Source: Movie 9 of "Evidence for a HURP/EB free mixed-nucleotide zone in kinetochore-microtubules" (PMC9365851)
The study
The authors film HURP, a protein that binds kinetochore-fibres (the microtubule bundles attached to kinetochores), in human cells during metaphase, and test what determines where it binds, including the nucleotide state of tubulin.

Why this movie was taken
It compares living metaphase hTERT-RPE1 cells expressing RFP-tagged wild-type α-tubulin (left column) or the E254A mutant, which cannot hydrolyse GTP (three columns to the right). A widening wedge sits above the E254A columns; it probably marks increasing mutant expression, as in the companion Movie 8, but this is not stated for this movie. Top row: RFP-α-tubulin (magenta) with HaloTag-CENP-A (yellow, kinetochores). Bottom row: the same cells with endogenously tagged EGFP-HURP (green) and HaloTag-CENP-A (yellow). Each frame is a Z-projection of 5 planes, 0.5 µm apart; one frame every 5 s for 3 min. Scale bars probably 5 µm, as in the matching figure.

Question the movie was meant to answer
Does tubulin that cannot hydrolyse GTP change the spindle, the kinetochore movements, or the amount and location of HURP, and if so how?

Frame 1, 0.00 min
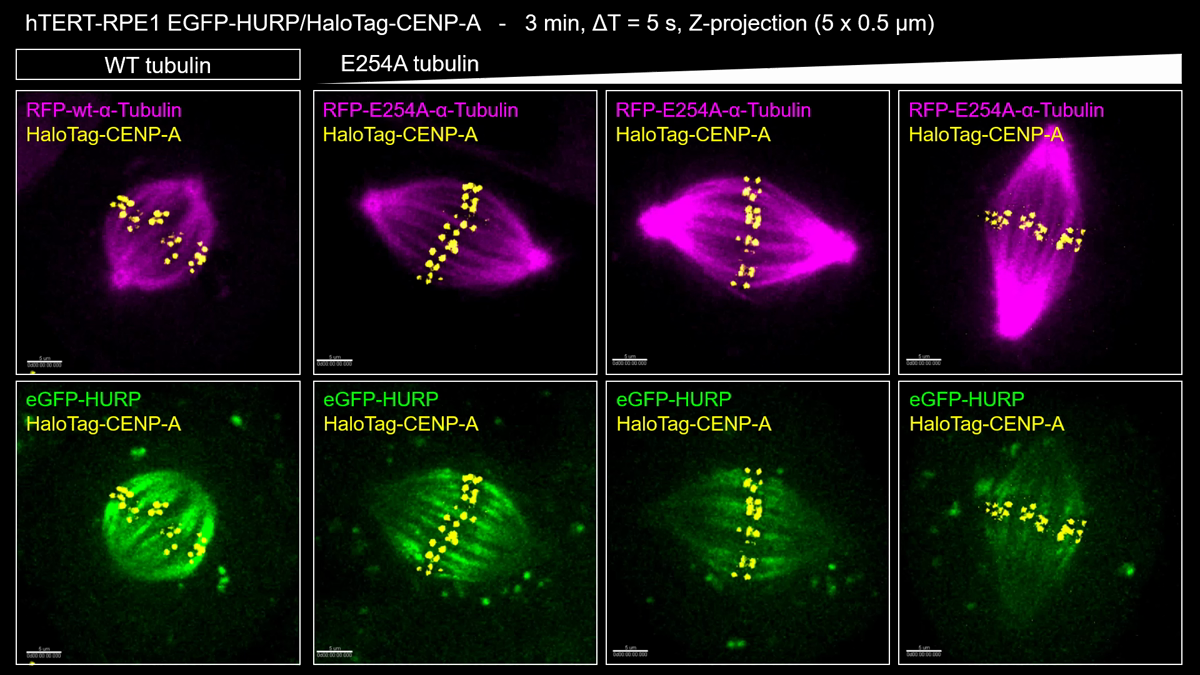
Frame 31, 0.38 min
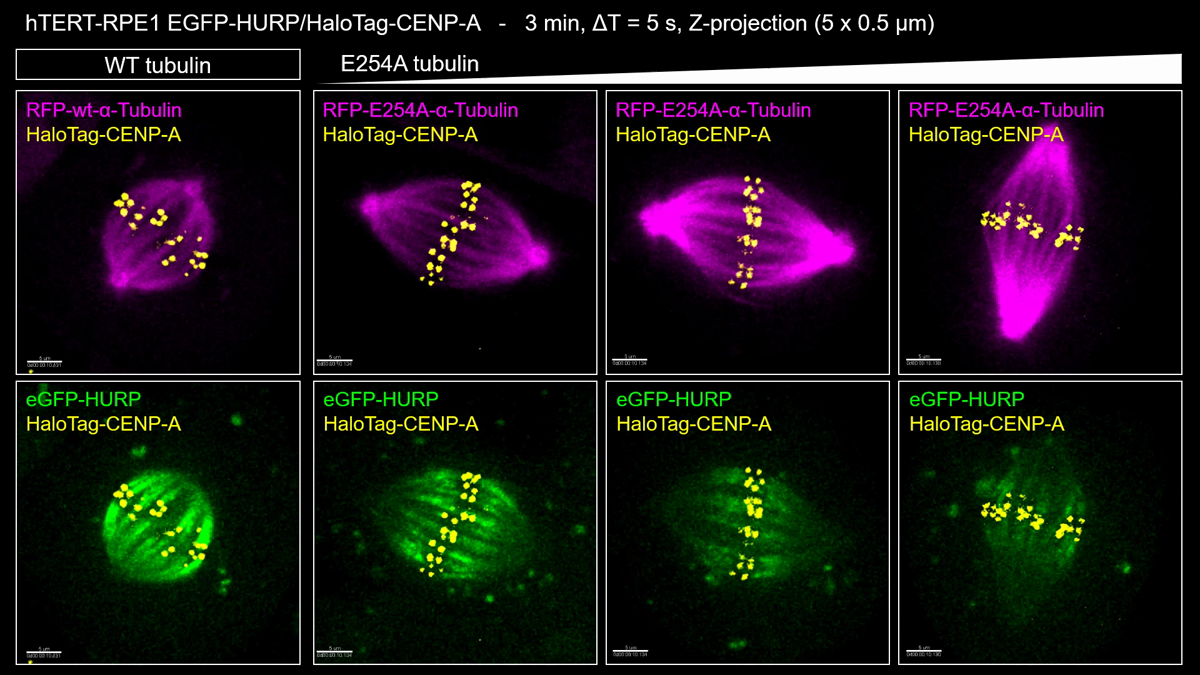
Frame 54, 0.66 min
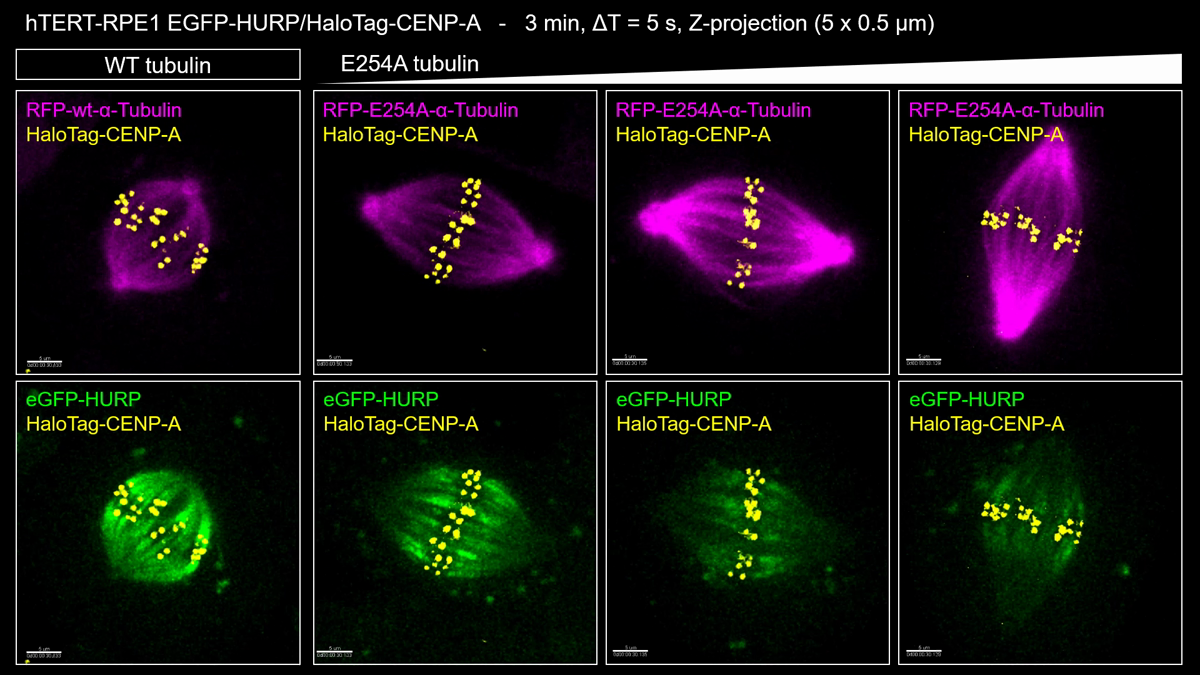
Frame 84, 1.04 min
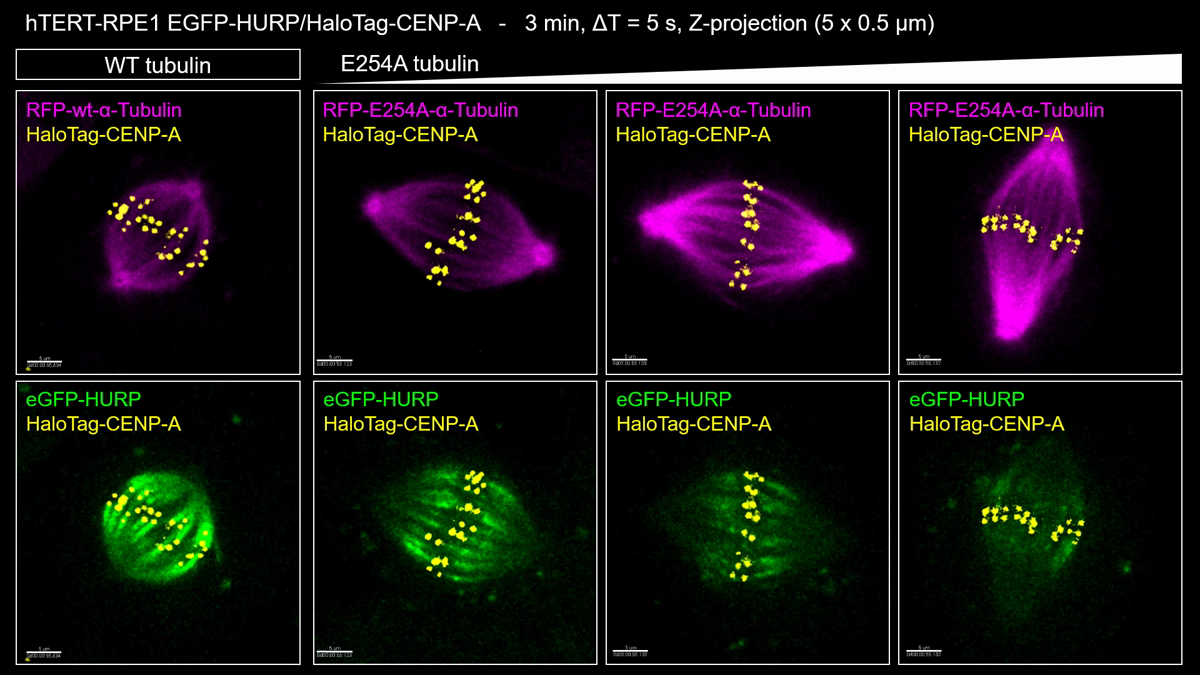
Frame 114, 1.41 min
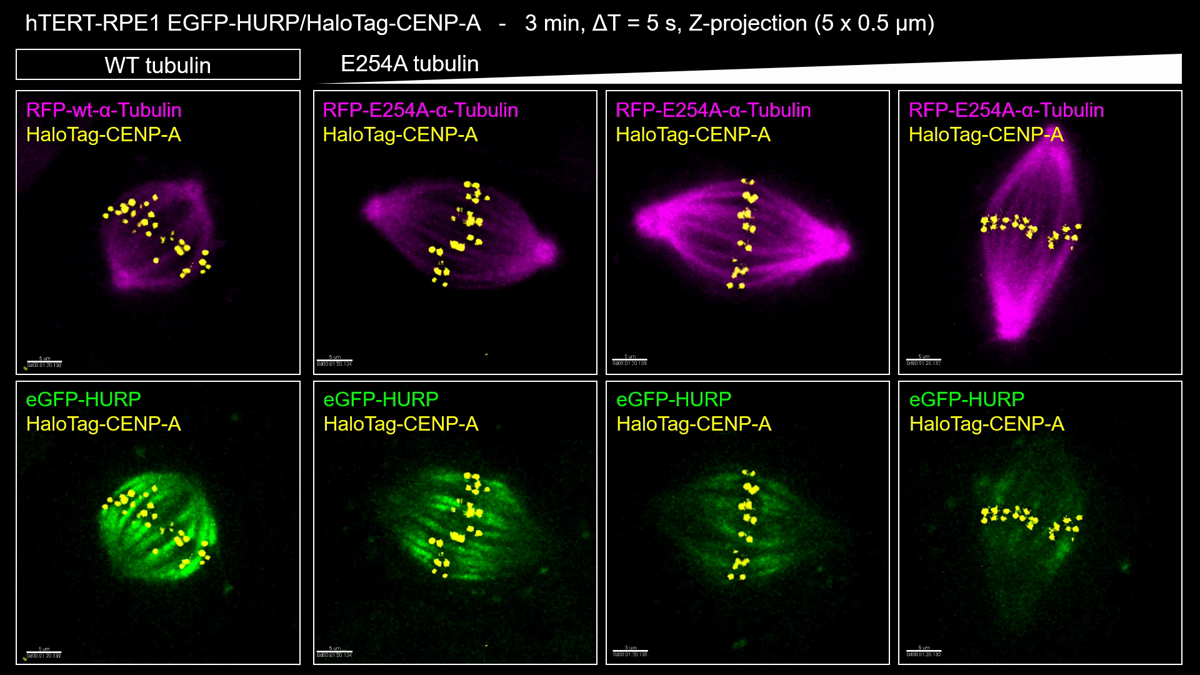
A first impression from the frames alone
HURP next to the kinetochore follows the direction of kinetochore movement. From the movie measurements in the notes: HURP beside a wild-type kinetochore is about a quarter brighter when that kinetochore moves poleward (fibre shrinking) than when it moves away (fibre growing), while HURP farther along the fibre does not differ. Inference: fresh GTP-rich lattice at a growing end excludes HURP, and shrinkage brings older, HURP-coated lattice up to the kinetochore. The pattern could make HURP a live readout of fibre end state. The same contrast is not resolved in the mutants, which fits a missing GTP-to-GDP boundary, but dim HURP and small movements also make it harder to detect there. A geometric alternative is that a poleward kinetochore simply sits deeper in a fixed, position-dependent HURP profile.

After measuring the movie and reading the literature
HURP avoids growing chromosome fibres: already published
In the one wild-type cell of this movie, the protein HURP is brighter beside a chromosome attachment point moving toward its pole than beside one moving away, which is the main published result of this paper and not a new finding.

First, the limits. This movie cannot show why HURP changes: it has no growth or nucleotide marker, depth cannot be matched, and there is one cell per condition. The coupling was not resolved in the two brighter mutants (4/9 pairs each), Movie 2 (5/8) or a Parthenolide cell (6/11), and was ambiguous in the lowest mutant (8/13).

As sister kinetochores oscillate at metaphase, one fibre shrinks while the other grows. The first reader noticed that HURP beside a wild-type kinetochore is brighter when that kinetochore moves poleward. I tracked CENP-A spots, paired sisters and measured HURP along each fibre in the 37 real time points.

The observation holds in that cell. HURP about 0.6-1.2 um from the kinetochore is 1.35 times brighter on poleward than on away kinetochores (CI 1.28-1.88), while beyond 2.3 um the ratio is 1.01. The reader's worry, that a poleward kinetochore just sits deeper in a fixed HURP profile, explains part of the pattern but not the direction effect, which survives position matching, beats 1000 time-shifted controls and is positive in 14 of 14 pairs. The DMSO cell of Movie 5 (10/10 pairs) and Movie 1 (6/8) agree, though the unadjusted Movie 1 ratio is uncertain.

The mutants do not support the reader's inference of a missing GTP-to-GDP boundary. Their kinetochores hardly move, and slow wild-type frames show no effect either (1.00). At intermediate speed wild type does exceed the two brighter mutants (by 0.36, intervals above zero), but these are single cells with velocities near tracking noise.

The wild-type result is the paper's central finding. Its abstract and first Results section say HURP accumulates on depolymerising fibres and leaves a gap on growing ones. Fig. 1B shows it by kymograph and Fig. 2C-E after 3D tracking of 69 pairs. Fig. 4 adds EB3. The check the reader proposed has largely been done. Nothing about the wild-type pattern is left as new.

On mechanism, the paper shows that HURP prefers GDP lattice in vitro and avoids E254A microtubules. Two details differ from the reader's account. HURP recovers with a half-time of about 10 s, so shrinkage cannot simply carry up old HURP, although the model includes transport. And the gap lacks both HURP and most EB3, so the authors infer a mixed-nucleotide zone.

Direction dependence in E254A cells was not found plotted: Fig. 5F gives whole-spindle HURP only, Supplementary Fig. 4E gives EB1. This movie cannot settle it.

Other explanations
1. Fixed HURP profile, kinetochore moving through it. FOR: near-band HURP rises with poleward position (0.15 per um). AGAINST: velocity effect survives position matching. Sole cause 7%; contributor, likely.
2. Depth, focus or overlapping fibres. Test not possible in this movie. FOR: 5-plane projection; weak sister anti-correlation. AGAINST: near-only effect, 14/14 pairs, the paper's 3D data. 3%.
3. Slow HURP loading on new polymer without nucleotide sensing. FOR: about 10 s lag. AGAINST: FRAP t1/2 10 s against gap lifetime about 45 s. 15% as main cause.
4. Tubulin detyrosination. AGAINST: gaps persist in Parthenolide (Fig. 3D). FOR, weakly: our measure found no coupling in that one cell (6/11 pairs). Under 5%.
5. Mutants: coupling unresolved because kinetochores hardly move. FOR: slow wild-type frames show none (1.00); over 1.6 um/min there are 2 and 11 frames per direction in the two brighter mutants against 147. AGAINST: at 0.8-1.6 um/min wild type still exceeds both (difference 0.36, CIs above 0), unless mutant velocities there are largely tracking jitter. About 60%.

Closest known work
Nearest: PMC9365851, the source paper (opened): same protein, cell line and result, in 3D with 69 pairs and 106 live fibres. Left as new for wild type: nothing. Left unplotted there, as far as read: direction dependence in E254A cells. PMC4457160 (opened, passages): EB3 at single kinetochores; small polymerisation bias on anti-poleward ones; same logic, different protein, opposite sign. PMC11549086 (opened, passages): HURP-microtubule structure and Kif18A; cites the source paper; no live HURP-versus-motion data in the passages read. PMC13360948 (search listing only): HURP silencing in breast cancer lines.

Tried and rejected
The first detection run, with border text in the crop, gave over 100 false spots in two mutant panels and was discarded (corrected). A fixed profile as sole cause was rejected by position covariate, terciles and time shifts. My earlier statement that the lowest-expressing mutant keeps the coupling was withdrawn: pooled r is significant, but only 8/13 pairs are positive and the slope CI includes 0. The E2 ratio above 1.6 um/min (1.18) is ignored because it rests on 2 frames per direction. Movie 2 and the Parthenolide cell are counted as not resolved, not as absence.

